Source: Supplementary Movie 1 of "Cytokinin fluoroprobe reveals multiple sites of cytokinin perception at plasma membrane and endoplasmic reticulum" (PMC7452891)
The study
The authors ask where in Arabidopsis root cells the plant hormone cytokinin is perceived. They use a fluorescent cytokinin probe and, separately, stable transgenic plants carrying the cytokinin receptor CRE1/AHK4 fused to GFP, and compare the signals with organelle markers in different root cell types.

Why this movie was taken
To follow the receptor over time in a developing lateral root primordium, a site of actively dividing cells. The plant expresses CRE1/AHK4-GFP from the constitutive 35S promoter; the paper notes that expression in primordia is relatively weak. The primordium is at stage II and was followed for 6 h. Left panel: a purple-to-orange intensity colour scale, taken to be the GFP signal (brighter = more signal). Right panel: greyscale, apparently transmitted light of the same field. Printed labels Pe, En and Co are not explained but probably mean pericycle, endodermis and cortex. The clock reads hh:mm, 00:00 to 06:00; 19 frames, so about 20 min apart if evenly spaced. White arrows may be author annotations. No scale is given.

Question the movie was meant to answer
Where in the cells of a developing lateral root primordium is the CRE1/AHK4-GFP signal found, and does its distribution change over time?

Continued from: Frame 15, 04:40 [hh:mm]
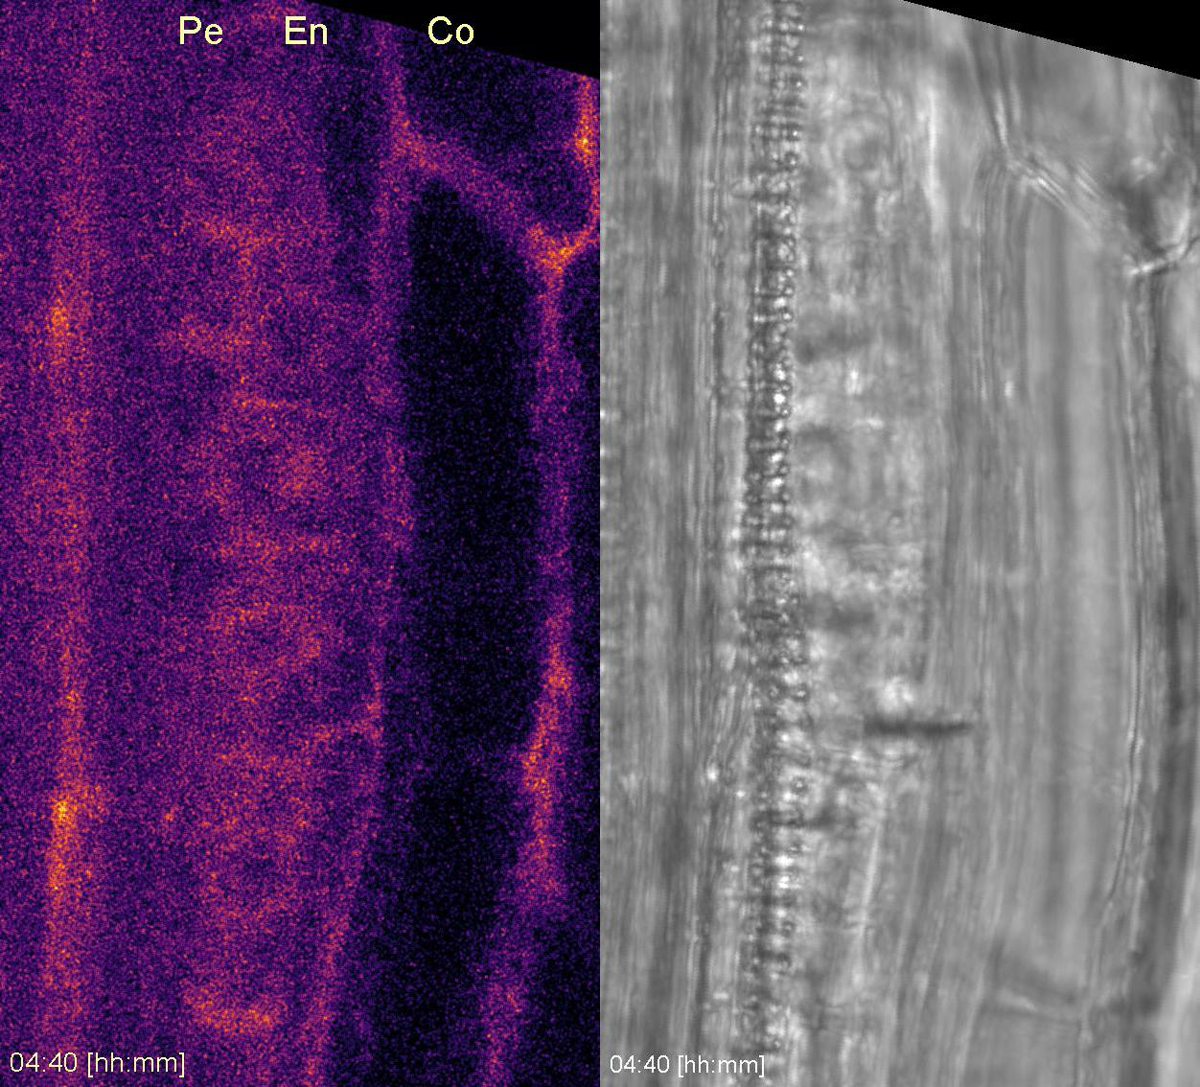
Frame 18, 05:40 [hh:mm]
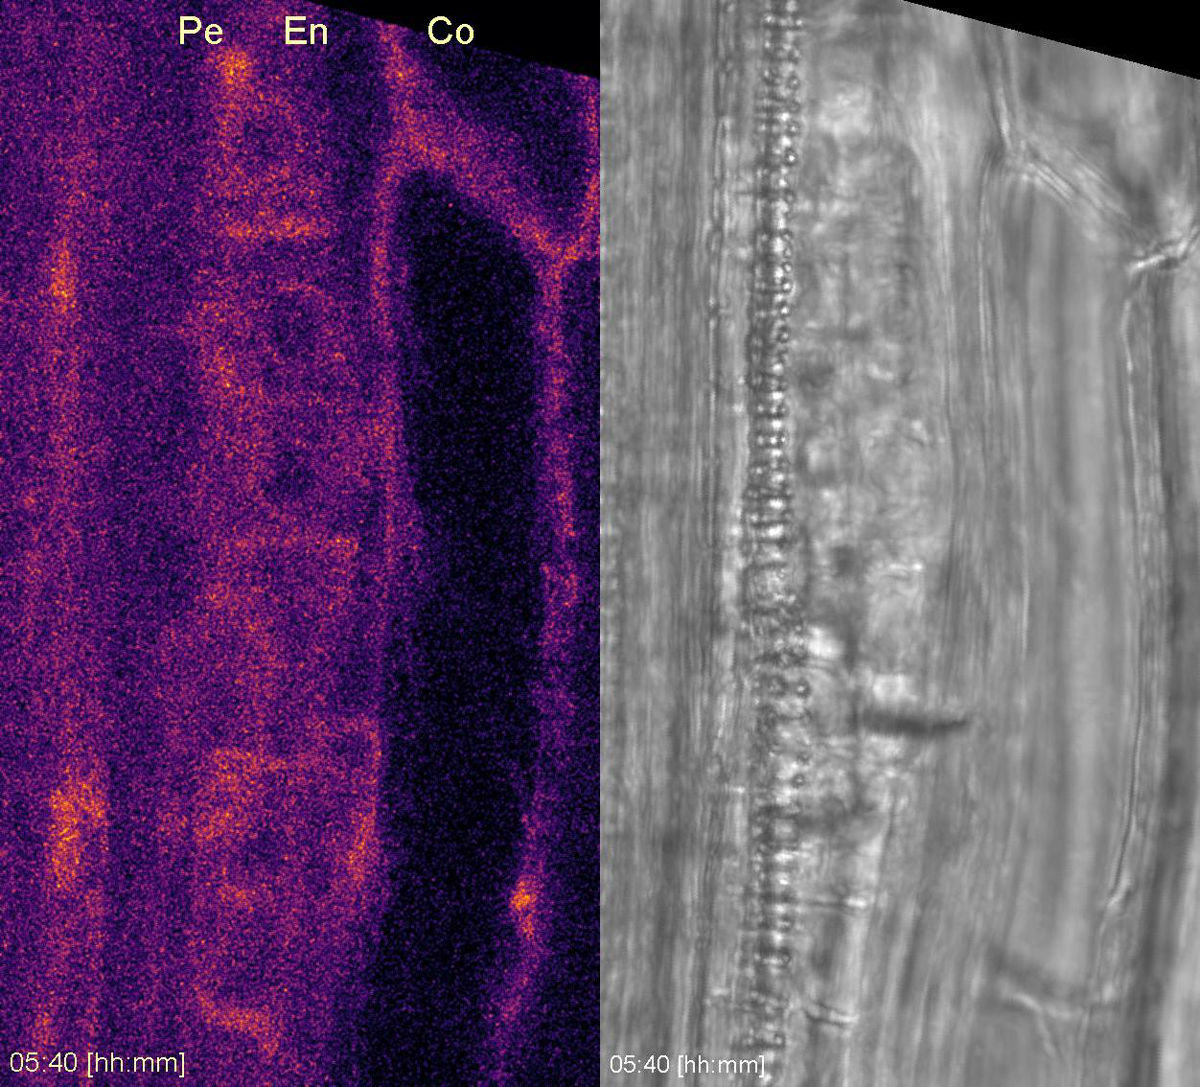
Two neighbouring primordium cells divide parallel to the root surface, building a second cell layer, and CRE1/AHK4-GFP gathers on the new plates. By 05:00 two lengthwise bars (arrowed) lie end to end, each nearly spanning its cell between transverse walls; neither was evident at 04:40, when the same two cells had lost their round nuclear outlines. Their brighter ends fit a phragmoplast that has moved to the plate margins, where vesicles still fuse and ER crowds in. A wall shifting into focus would not readily explain this brief, paired enrichment, which repeats the burst at the transverse plate of 01:00.

The bars run in line with the lengthwise boundary already present in the adjoining part of the primordium, so these divisions extend the two-layered region along it.

By 05:20 the bars are dimmer and blurred. A dark, rimmed oval lies on the outer side of each, as expected for the outer daughter nuclei; the inner daughters are not clearly resolved. At 05:40 rimmed ovals remain in the outer layer. The receptor probably disperses or is retrieved as the plate matures, though focus may contribute. Older transverse walls and the internal pool keep signal, so the concentration is local and transient.

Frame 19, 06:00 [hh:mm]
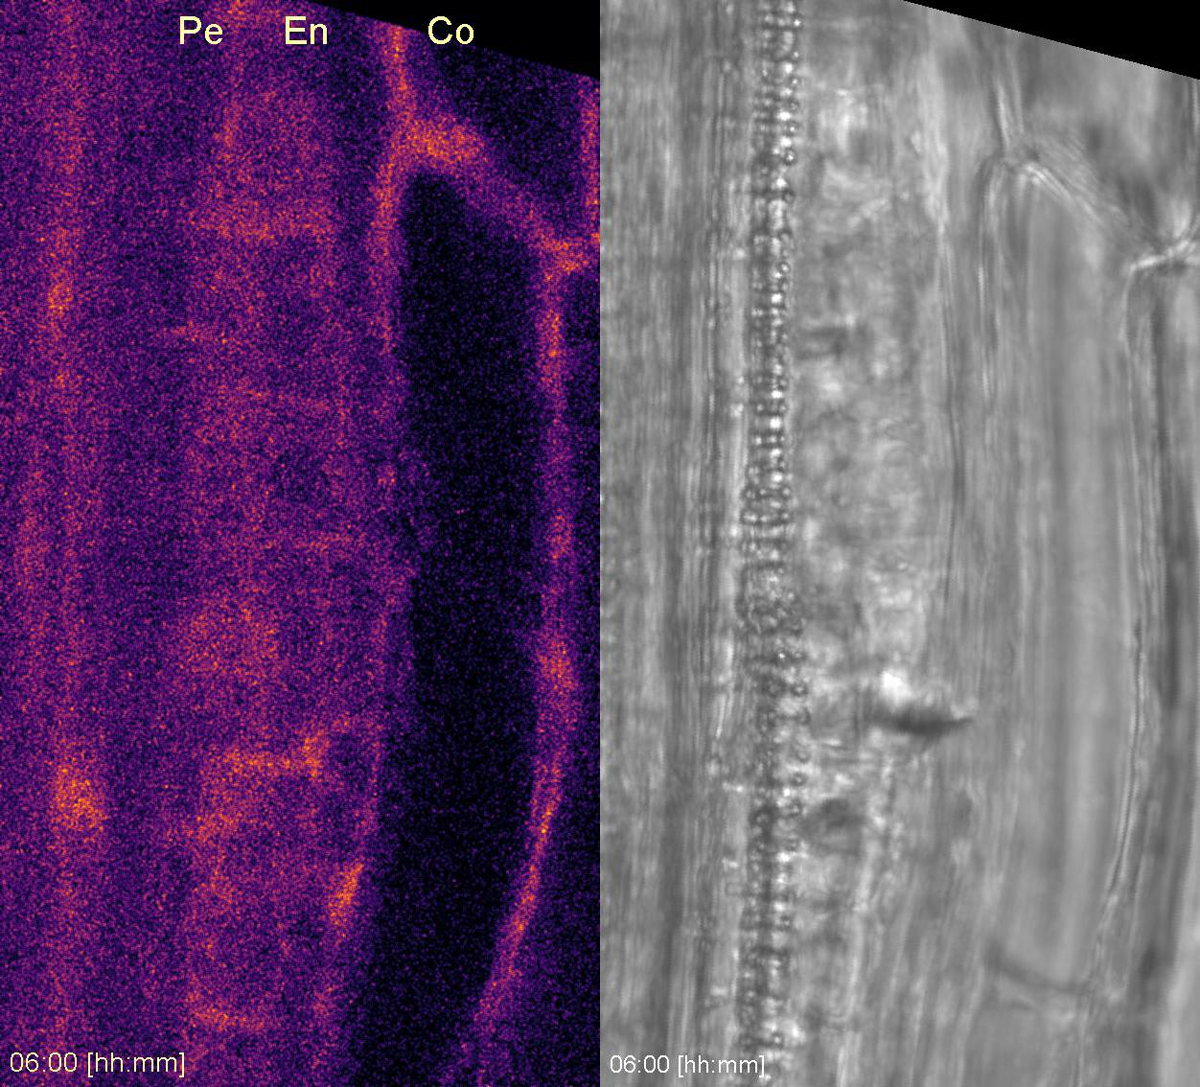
The primordium ends the movie without another clear division, and CRE1/AHK4-GFP has returned to its baseline pattern. Diffuse internal signal, probably mostly ER, fills the cells, while several older transverse walls keep their lines of receptor. The paired plates that were bright at 05:00 show no renewed enrichment, which fits a brief accumulation during cytokinesis. The rimmed nuclei of 05:40 are now hard to make out, but the walls have blurred too, so a focus shift is likelier than loss of receptor from the nuclear envelope.

The cortical cell keeps moving its cytoplasm: the compact knot on its outer side has gone, and receptor now runs along that rim as a longer strip with a local swelling, fitting streaming around the vacuole.

Over six hours, the receptor therefore occupies both internal membranes and cell boundaries, concentrating briefly at forming plates. Without membrane markers here, plasma membrane and adjacent ER at mature boundaries remain unresolved.

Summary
Pericycle-derived cells are dividing to build a lateral root. Cytokinin restrains this programme in other work, but its action was not tested here. At 00:00 CRE1/AHK4-GFP is diffuse in the cytoplasm-rich primordium and confined to a thin rim in the vacuolated cortical cell. One cell loses its receptor-rimmed nucleus by 00:40, forms a bright transverse plate (arrowed) at the same place at 01:00, and shows nuclear rings on either side by 01:20. Further transverse boundaries appear from 02:00 without such a burst and may be older walls entering focus. At 04:40 two neighbouring nuclei lose their round outlines, and by 05:00 those cells form lengthwise plates (arrowed) rich in receptor. These dim by 05:20, and internal signal and older walls dominate at 06:00. A transient strand crosses the cortical vacuole at 03:40.

The primordium widens throughout, reaching roughly one and a half times its starting width; most of the change comes before about 04:00. The cortical cell narrows by about a sixth over the same period, though focus shifts could contribute.

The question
The movie answers partly. CRE1/AHK4-GFP occupies an internal pool, probably ER and nuclear envelope (rings at 00:20, 01:00, 01:20 and 04:00), and cell boundaries (transverse walls at 03:40, 04:40 and 06:00). Its distribution changes locally: receptor concentrates on forming plates at 01:00 and 05:00, and each time the signal drops sharply within 20 minutes, although the transverse boundary keeps a weaker line. No lasting shift of the whole pool is visible. The plates could mean that some receptor enters the secretory pathway, but they do not prove it: an ER-resident protein, SMT2-GFP, reaches the division plane independently of vesicle delivery (PMC11275053). In other work part of AHK4-GFP lies outside the ER, including at the cell surface (PMC7453015). Here, without membrane markers, plasma membrane cannot be separated from adjacent ER, weak signal and focus changes limit comparison, and 35S overexpression may alter location. Hormone perception itself was not measured.

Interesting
Neighbouring cells may yield to the primordium. The cortical cell narrows, in transmitted light as well, and the endodermis is about a third thinner by 06:00. Endodermal shape change or volume loss accommodates primordia in other work (PMC8827652); cortical narrowing could be passive compression. Confidence is moderate for the narrowing, low for its cause; three-dimensional imaging with a plasma-membrane marker would measure cell volumes.

Two adjacent cells appear to lose their nuclear outlines by 04:40 and both form lengthwise plates by 05:00. They may share a cell-cycle cue or have similar ages, or coincide by chance. I am fairly sure of the pairing, but not of any coordination; many primordia with microtubule and cell-cycle reporters would test it.

The cortical strand at 03:40 is visible in both views and gone by 04:00. It probably carries receptor-bearing ER along actin, and might reflect mechanical disturbance from the primordium or ordinary streaming. The strand is moderately certain, the cause speculative. Faster imaging with ER and actin markers, latrunculin treatment and cortical cells away from primordia would distinguish these.

